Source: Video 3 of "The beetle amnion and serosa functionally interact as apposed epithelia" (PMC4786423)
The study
The authors use EGFP enhancer trap lines, live imaging and RNAi to examine the amnion and the serosa, two thin epithelia that surround the embryo, and what each does in late embryogenesis.

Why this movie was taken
To follow both tissues at high temporal resolution late in development, against embryonic landmarks. Two live heterozygous embryos without RNAi are shown side by side, in anterior-ventral view, anterior left. Left: amnion line HC079 x heart line G04609. Right: serosa line G12424 x G04609. EGFP (grey) marks the named tissue plus selected embryonic domains in head, segments and legs. Coloured dots and tracks follow selected extraembryonic nuclei; track colour encodes time (red, orange, yellow, green: 8.3 min each; blue: last 3.3 min). Light sheet maximum projections, every 20 s for 36.7 min at 19.5 ± 1°C; clock in min:s. Light comes from the top, so the lower part is degraded. The final frame labels antennae (An), labrum (Lr), maxillae (Mx), labium (Lb) and first thoracic segment (T1). Scale bar 50 µm.

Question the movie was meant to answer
How do the labelled amnion and serosa, and their tracked nuclei, behave over this period relative to the embryo, and do the two tissues differ in where, when or how fast anything changes?

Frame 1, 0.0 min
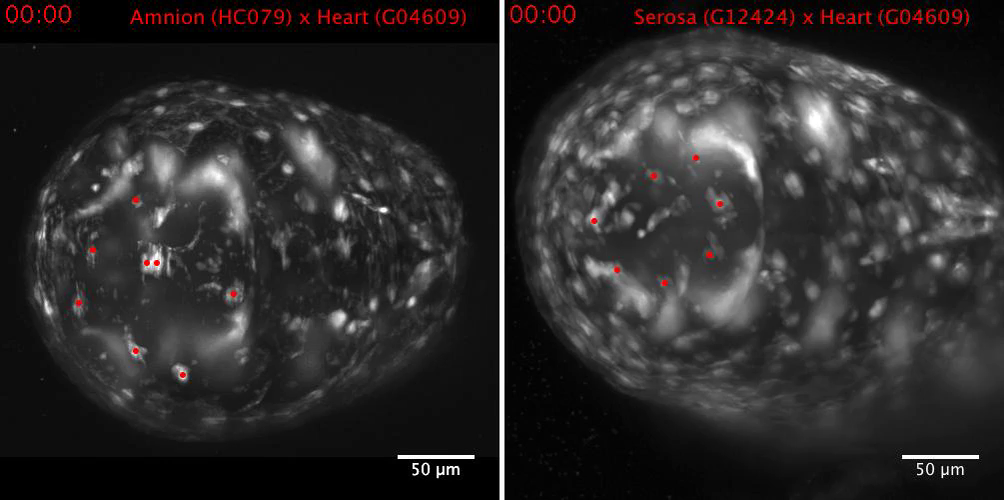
Two thin, squamous extraembryonic epithelia wrap this late Tribolium embryo. The serosa surrounds the whole embryo beneath the eggshell, while the amnion covers its ventral side. In other work, the serosa ruptures under the head and contracts toward the back, turning the tissue away from the embryo before the back closes; its contracting cells are rich in F-actin (PMC3828757), so actomyosin contraction probably helps drive withdrawal. The experiment asks where and when each tissue changes over the head, and how fast, using tracked nuclei against embryonic landmarks. Because the tissues are imaged in different embryos, comparing their timing depends on matching stages.

At the start, both tissues still appear to cover the head. Eight amnion nuclei are marked, including a close pair near the ventral midline, and seven serosal nuclei are marked over the equivalent region. Their wide spacing fits flattened cells stretched over the embryo, and in the serosal line many more labelled nuclei spread over the flanks and trunk. The broad, blurred arcs and patches are probably deeper EGFP domains of head and segments, seen through the membranes by projection. The heart line carried by both embryos also labels serosa weakly, most strongly in the anterior (PMC4117572), so some faint outer nuclei in the amnion embryo may be serosal. Neither tissue shows an unambiguous free edge, though dark gaps between nuclei cannot prove the sheets are continuous. This one frame reveals neither movement nor tension.

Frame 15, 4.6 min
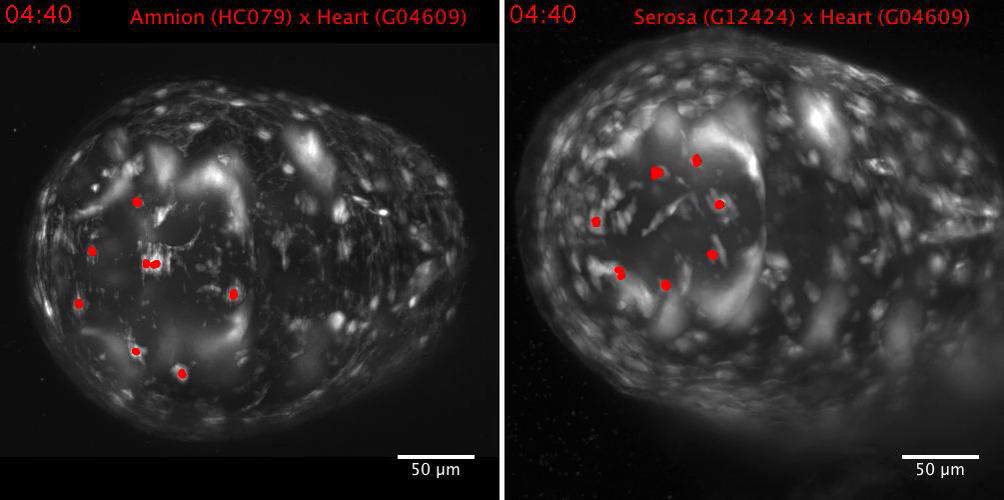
Both membranes are holding their position over the head, so withdrawal has not visibly begun in either. The tracked amnion nuclei stay within about 1–2 µm of where they started, including the midline pair. The serosal nuclei shift by up to roughly 5 µm, in differing directions, and most of that occurs early. With no shared direction and no retreat from the head landmarks, which stay within about 1 µm, this looks like local jostling or slight stretching. The serosa's slightly larger shifts are too small to show that it leads.

The change is local. Among the tracked serosal nuclei, a broken, beaded labelled streak gradually becomes longer and more continuous, and a curved strand beside the amnion's midline pair becomes smoother and clearer. These may be stretched cells or small folds aligning under tension while the sheets as a whole resist it, but the streak could equally be an embryonic domain beneath the serosa, and slight tilting could look the same. Neither is clearly a tissue edge, so I would not call either a rupture.

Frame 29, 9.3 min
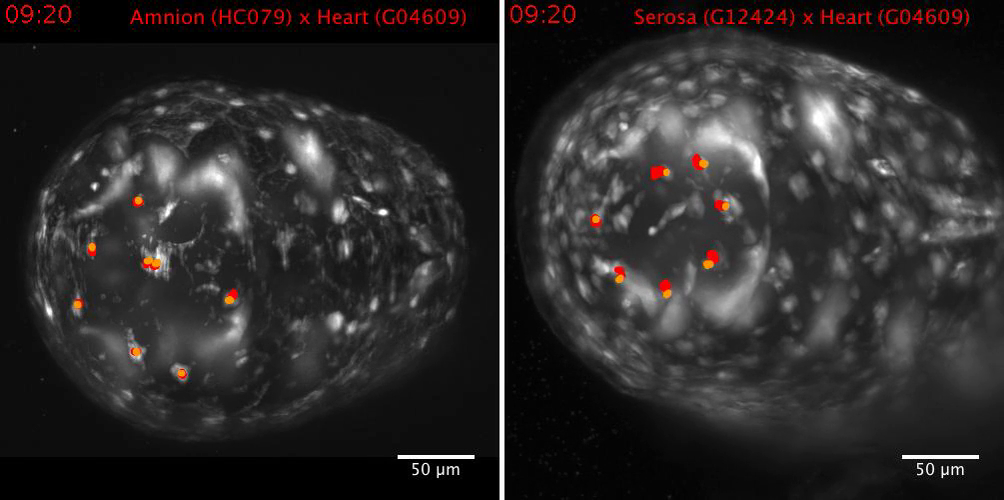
The serosa-line embryo begins to shift as a whole under its membranes, while one side of the serosa also stretches; the amnion shows only localized change. The head landmarks beneath the serosa drift about 3–4 µm posteriorly. The serosal nuclei on one flank move posteriorly by about the same 3–5 µm, so they are mostly carried along with the head. Those on the opposite flank instead move 4–5 µm away from the midline, which the head does not do, and the two posterior nuclei facing each other across the midline separate from about 33 to 39 µm. That is real local stretching, probably from tension in the sheet.

Between them, the strand shortens and thickens and its anterior end becomes a blunt knob. The strand drifts back by the same amount as the head, so it may belong to the embryo rather than the serosa, and its change is weak evidence for serosal opening.

In the amnion, whose head landmarks do not move, the dark oval bordered by the curved strand is sharper. It could be a small opening or a fold. One posterior nucleus moves about 5 µm, but most barely move. Without matched stages, this does not establish which tissue changes first.

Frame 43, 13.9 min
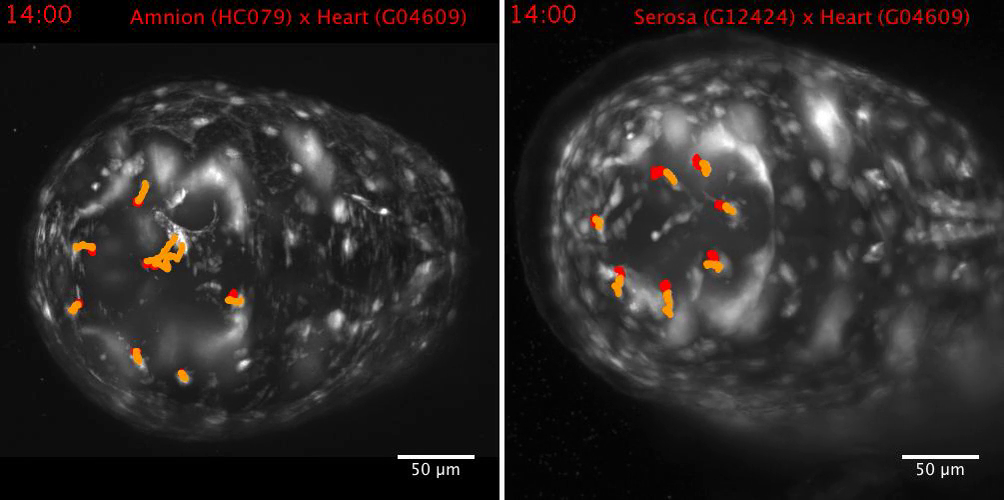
The amnion now appears to open over the head, while the serosa undergoes a slower, mainly shared displacement. The amnion's midline pair carries bright tissue roughly 20 µm posteriorly and toward one flank, accelerating after about 12 min and ending beside the oval's rim. The nearest anterior and flank nuclei move about 10–12 µm outward, whereas the others on the anterior and opposite flank move only 2–6 µm. This outward, asymmetric retreat against fixed head landmarks fits rupture beside the midline, followed by recoil and gathering of the torn sheet, probably under actomyosin tension. The oval shifts and rounds up; it may be one part of this opening.

In the other embryo, the serosa-covered surface draws back about 9 µm from the eggshell at the anterior pole, and the head landmarks beneath move about 5 µm posteriorly and sideways with it. The embryo and its membranes are therefore pulling away from the shell together, perhaps because the wrapping tissues are squeezing it or fluid is shifting; the movie reports neither. Most serosal nuclei move 2–6 µm, little more than the head. Only the two opposite-flank nuclei clearly exceed it, at 10–13 µm outward. The posterior pair stops separating, and the strand travels with the head. Faster amnion motion here does not show that the amnion ruptured first.

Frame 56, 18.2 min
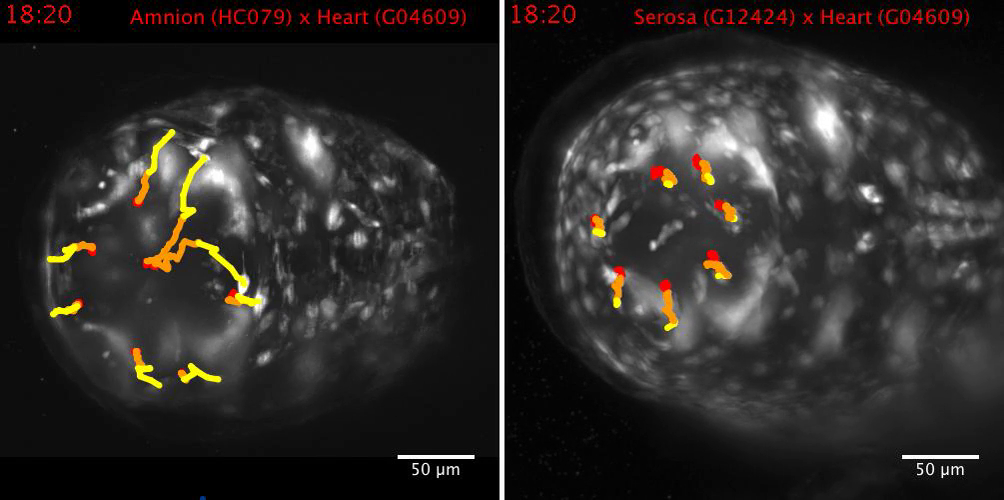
The amnion now tears open across the head and its margins recoil, while the serosa barely moves. The midline pair stays together until about 15 min, then splits: one nucleus runs roughly 55 µm to a flank, the other about 45 µm posteriorly to the rear tracked nucleus, leaving about 85 µm between them. A labelled thread joining the posterior-moving nucleus to the oval's rim stretches thin and parts at about 17.5 min; the oval's curved strand then collapses and gathers at the flank, so both were probably last tissue bridges.

The sharpest change comes within 20 s, between 16:40 and 17:00 on the clock. The whole labelled surface of this embryo pulls away from the eggshell, about 11 µm at the anterior pole, and stays back, while the head landmarks shift only 2–4 µm. A lateral recording of the same amnion line also shows the surface leaving the shell at the time marked as rupture, so a sealed layer has probably given way or pressure has dropped; I cannot tell whether the unlabelled serosa is involved. From then on all the amnion nuclei retreat, about 11–38 µm for the other six, and a bright free margin slips over the anterior pole by about 18 min. This fits release of stored tension, probably aided by actomyosin contraction.

Serosal nuclei shift only about 3–8 µm, partly with the head. I see no serosal hole or comparable recoil.

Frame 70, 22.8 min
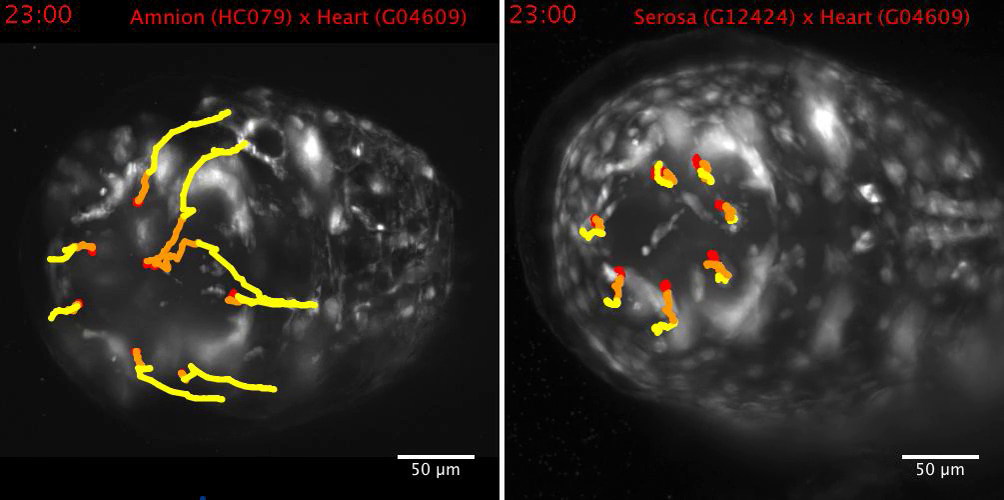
The amnion's opening now widens past the head, as its recoiling margin turns posteriorly over the trunk. At about 18:40 on the clock a taut, thin cord briefly arcs between the flank nucleus and the rear nucleus along this margin; it is gone 20 s later, probably another bridge or stretched edge giving way. Nuclei on both flanks that had moved outward bend rearward, advancing about 27–42 µm, as does the rear nucleus (about 38 µm). The other midline nucleus can no longer be separated from the rear nucleus's track. Head and segment domains shift by 3 µm or less, so the tissue is sliding over the embryo. The rear nucleus covers roughly 13 µm by 19 min, then slows several-fold, fitting viscoelastic release of stored tension, probably followed by slower contraction or drag. Fine wrinkles spread over the trunk, suggesting that retreating amnion is folding. The dark ringed gap at one flank may be another hole or a fold. The anterior pair barely moves at the visible pole.

The serosa remains in place. Its anterior and flank nuclei shift about 5–13 µm forward or outward while posterior ones hardly move, and an elongated labelled strip draws out across the head beside the posterior nuclei. This is stretching, still without clear rupture.

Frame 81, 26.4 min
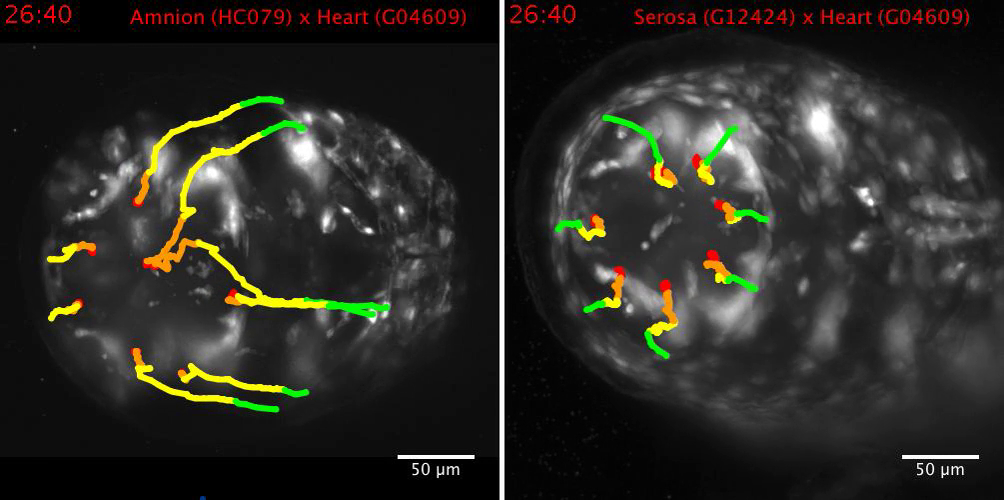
The serosa now opens over the head, about ten minutes after the amnion's opening on this clock, although staging between the two embryos remains unverified. The elongated strip lying across the head thins into threads from about 24.5 min and parts by about 26 min. All seven tracked serosal nuclei spread away from a common centre as this happens and quickly accelerate, travelling roughly 37–46 µm on one flank and 14–25 µm elsewhere. A rounded, nucleus-poor window with a distinct rim expands as surrounding cells crowd together. This fits rupture and recoil under tension, probably sustained by actomyosin contraction. The central strand does not join this recoil and moves only with the head, so it is probably embryonic. The head itself begins to move forward by 3–5 µm.

The amnion withdraws farther over the trunk: its rear nucleus advances about 47 µm, slowly until about 24.5 min, then surging at roughly 20 µm/min. That second surge argues against simple relaxation from the first tear. Another attachment may have failed, or this embryo's own unlabelled serosa may have opened and reduced resistance; its head too starts to move forward by about 4 µm. The two rear nuclei separate again, and the flank's ringed gap collapses as the margin gathers, leaving sharper segment domains behind it.

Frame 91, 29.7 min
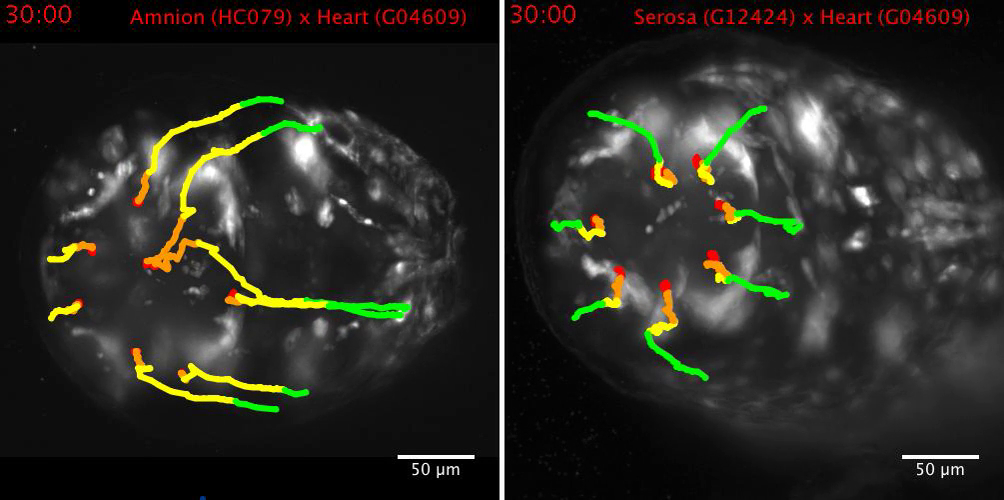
The serosa now strips back off the head, in bursts rather than one smooth recoil. The two posterior tracked nuclei jump about 15–18 µm within 40 s, barely move until about 29 min, then advance another 4–5 µm. The amnion also raced, slowed and surged, so both sheets probably release stored tension quickly, then wait on drag, a remaining attachment or slower actomyosin contraction.

The rim crowded with serosal cells thins and disappears from the anterior pole by about 28–29 min, probably as the edge slips over toward the dorsal side. Flank nuclei travel about 23–30 µm, turning or continuing rearward, and elongated cells align along the posterior margin. That margin ends as a taut strand peaked at one tracked nucleus, suggesting uneven pull. Meanwhile the uncovered head shifts 5–9 µm the opposite way, forward and to one side, and the central strand shifts sideways rather than retreating with the serosa. The sheet is therefore retreating over an embryo that is itself moving into the freed space, perhaps because the serosa no longer presses on it.

The amnion, already over the trunk, only creeps: its rear nuclei advance roughly 14 µm with slowing speed, and its folds gather ahead of them. Flank tracks that have stopped may simply be nuclei passing out of view.

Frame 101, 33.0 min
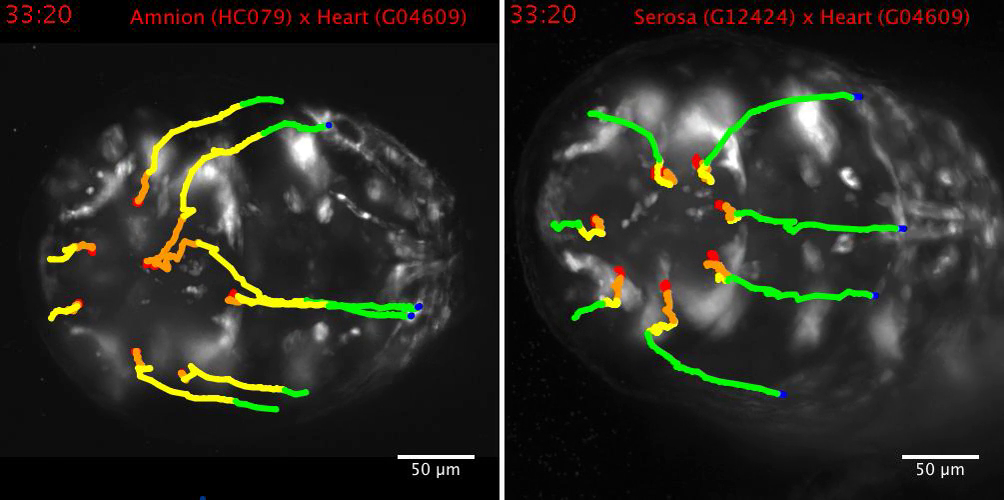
The serosa now makes its fastest retreat so far along the midline, leaving the head and sliding over the thorax. By the movie's clock, its midline nucleus reaches almost 40 µm/min between 31:00 and 31:40, then slows to roughly 10–15 µm/min. It covers about 65–70 µm in all, and the other three tracked margin nuclei cover about 50–60 µm. All four share this burst, so the margin probably acts as one mechanically linked cable. Its elongated cells form a taut arc, with nuclei crowded behind it. Another burst fits a released attachment or reduced drag on a sheet still contracting, probably through actomyosin.

As the edge passes, a pair of bright embryonic domains sharpens and shifts about 10 µm forward, mostly during the burst, and one then moves about 12 µm outward. They are probably in the legs, where the heart line labels presumptive sensory cells (PMC4117572). The forward shift is not special to them: the head landmarks advance 6–10 µm and a neighbouring segment domain about 4 µm. The front of the embryo is thus moving toward the anterior shell as the serosa leaves, consistent with the serosa having held it back, though pull and pressure are not measured. The outward leg movement is more local.

The amnion merely creeps 3–8 µm and stays folded over the trunk, and that embryo's head is still, so its main withdrawal occurred earlier on this clock, still without verified stage matching.

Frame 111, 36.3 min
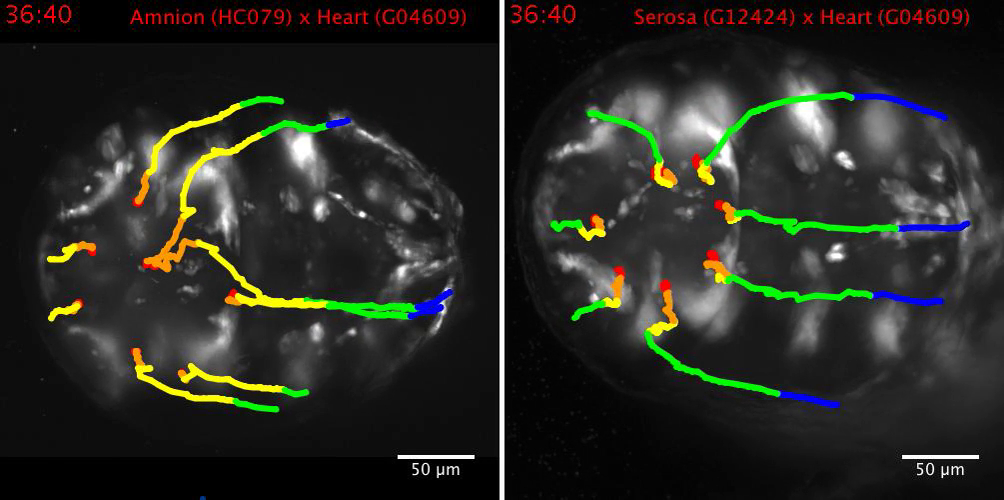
The serosa finishes uncovering the ventral thorax in this view, then brakes, while the amnion resumes modest withdrawal. By the clock, serosal margin nuclei advance about 36–58 µm. One paramedian nucleus peaks near 34:00–34:20 and a flank nucleus at 34:20–35:00 (about 45 µm/min), while the other flank nucleus advances more steadily. This staggering weakens my single-linked-cable reading: sections of the margin probably shed drag or attachments independently. After 35:00 most barely advance, though nuclei rounding the egg's curve would also appear slow.

As the serosa passes, the paired bright domains, probably leg parts, move about 7–12 µm away from the midline on each side, then stop at about 35:00, consistent with released compression. The head advances another 4–5 µm, so the embryo is still settling forward. Crumpled midline tissue stays behind the margin, so it is probably not retreating serosa.

The amnion's rear nuclei advance about 20 µm and its flank folds tighten into a thin cord. Thus the serosa, opening later on this clock, covers a comparable distance in about 12 minutes, against more than 20 for the amnion; stage matching remains unverified.

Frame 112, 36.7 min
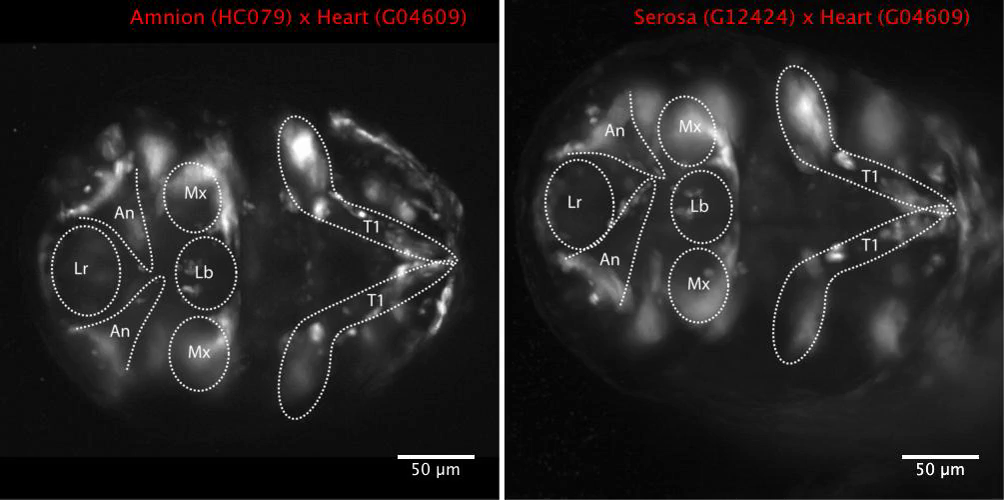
Neither tissue visibly moves in this interval, and the last image is probably the same time point with its landmarks outlined, so it adds anatomy rather than a new event. Both membranes have uncovered the antennae, labrum, maxillae, labium and first thoracic legs. The rear tracked nuclei of both tissues ended near the first-leg tips, about 140–165 µm behind where they began. Starting sites are less exact, because the outlined heads now lie farther forward than at the start, by about 4–9 µm in the amnion embryo and 10–17 µm in the serosa embryo. Allowing for that, the rear nuclei began over or just behind the labium, and the amnion's midline pair between the inner ends of the antennae; the serosal nuclei spread from roughly the same area.

Both tissues therefore probably open at a similar ventral head site, the amnion about ten minutes earlier. The similar appendage layout makes the comparison fair, but cannot match stages to the minute. The central strand in the serosa embryo lies along an antenna's outlined margin, so it is embryonic. The bright thoracic pair lies on the outlined first legs, supporting my leg reading, and much of the crumpled midline tissue falls at their tips, so it is probably leg too. Gathered amnion now lies beside and behind these legs, consistent with folding during withdrawal.

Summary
The serosa and amnion are thin epithelia covering the late embryo. They open ventrally over the head and slide back, exposing head and thoracic appendages. Contractile tension probably drives this, but the movie shows motion, not force.

On the clock, amnion nuclei barely moved until about 12 min. By 14 min the amnion appeared to be opening beside its paired midline nuclei. Just before 17 min the whole labelled surface of this embryo snapped about 11 µm away from the anterior eggshell within 20 s, thin bridges parted, and all tracked nuclei retreated. The amnion lay over the trunk by 23 min, surged again after about 24.5 min, then mostly crept as gathered folds.

The serosa-line embryo drew back from its shell more gradually, mostly between 9 and 15 min, its head drifting about 10 µm with it. After about 24.5 min the serosa opened from a similar head region. It retreated in bursts, one near 31 min, and cleared the ventral thorax by about 35 min. Meanwhile the head advanced about 22–27 µm, opposite to the retreating sheet. The last frame shows antennae, mouthparts and first legs uncovered in both embryos. Dorsal events lie out of view.

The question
The movie answers this partly. It clearly shows where: both tissues open over the ventral head, near the inner antennae and labium, and withdraw to the first-leg tips. On this clock the amnion opens about ten minutes earlier: at 14–23 min its nuclei disperse while serosal nuclei stay near their starting places. The serosa then covers a comparable distance faster, about 12 minutes against more than 20, with bursts near 40–45 µm/min. The amnion-first order is strongly suggested, not proven, because it compares one embryo per tissue. Two cues hint at similar staging: both embryos leave the shell before the serosa opens, and both heads start forward at about 23–26 min. Neither cue dates the unlabelled tissue. Neither cause nor force is tested.

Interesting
1. Both sheets retreat in bursts and pauses, and the amnion's second surge falls near serosal opening on the clock, when its own embryo's head also starts forward. Attachments may fail in steps, or that embryo's unlabelled serosa may have opened and freed the amnion. I am confident of the bursts, not the link. A two-colour line in one embryo, plus laser cuts to the serosa, would test it.

2. The amnion opens off-centre, beside a close midline pair and an oval gap bordered by a strand. A lateral recording of the same line also shows bright-edged rings on the lower head more than an hour before rupture and a large ringed gap widening there afterwards, so such sites may recur, though the views cannot be matched cell for cell. Imaging many embryos with membrane, junction and myosin markers, then ablating the pair, would show whether the site is fixed and required.

3. The embryo moves too. In the serosa line the head is carried back about 10 µm before opening and advances 22–27 µm afterwards, and the first-leg domains shift forward and outward as the serosal edge passes. The membranes probably squeeze or hold the embryo. I am confident of the movement, not its cause. Muscle is a less likely driver, since twitching is first detected hours after serosal rupture (PMC4117572, at 30°C). Cutting the serosa early should release the head and legs if it is responsible.

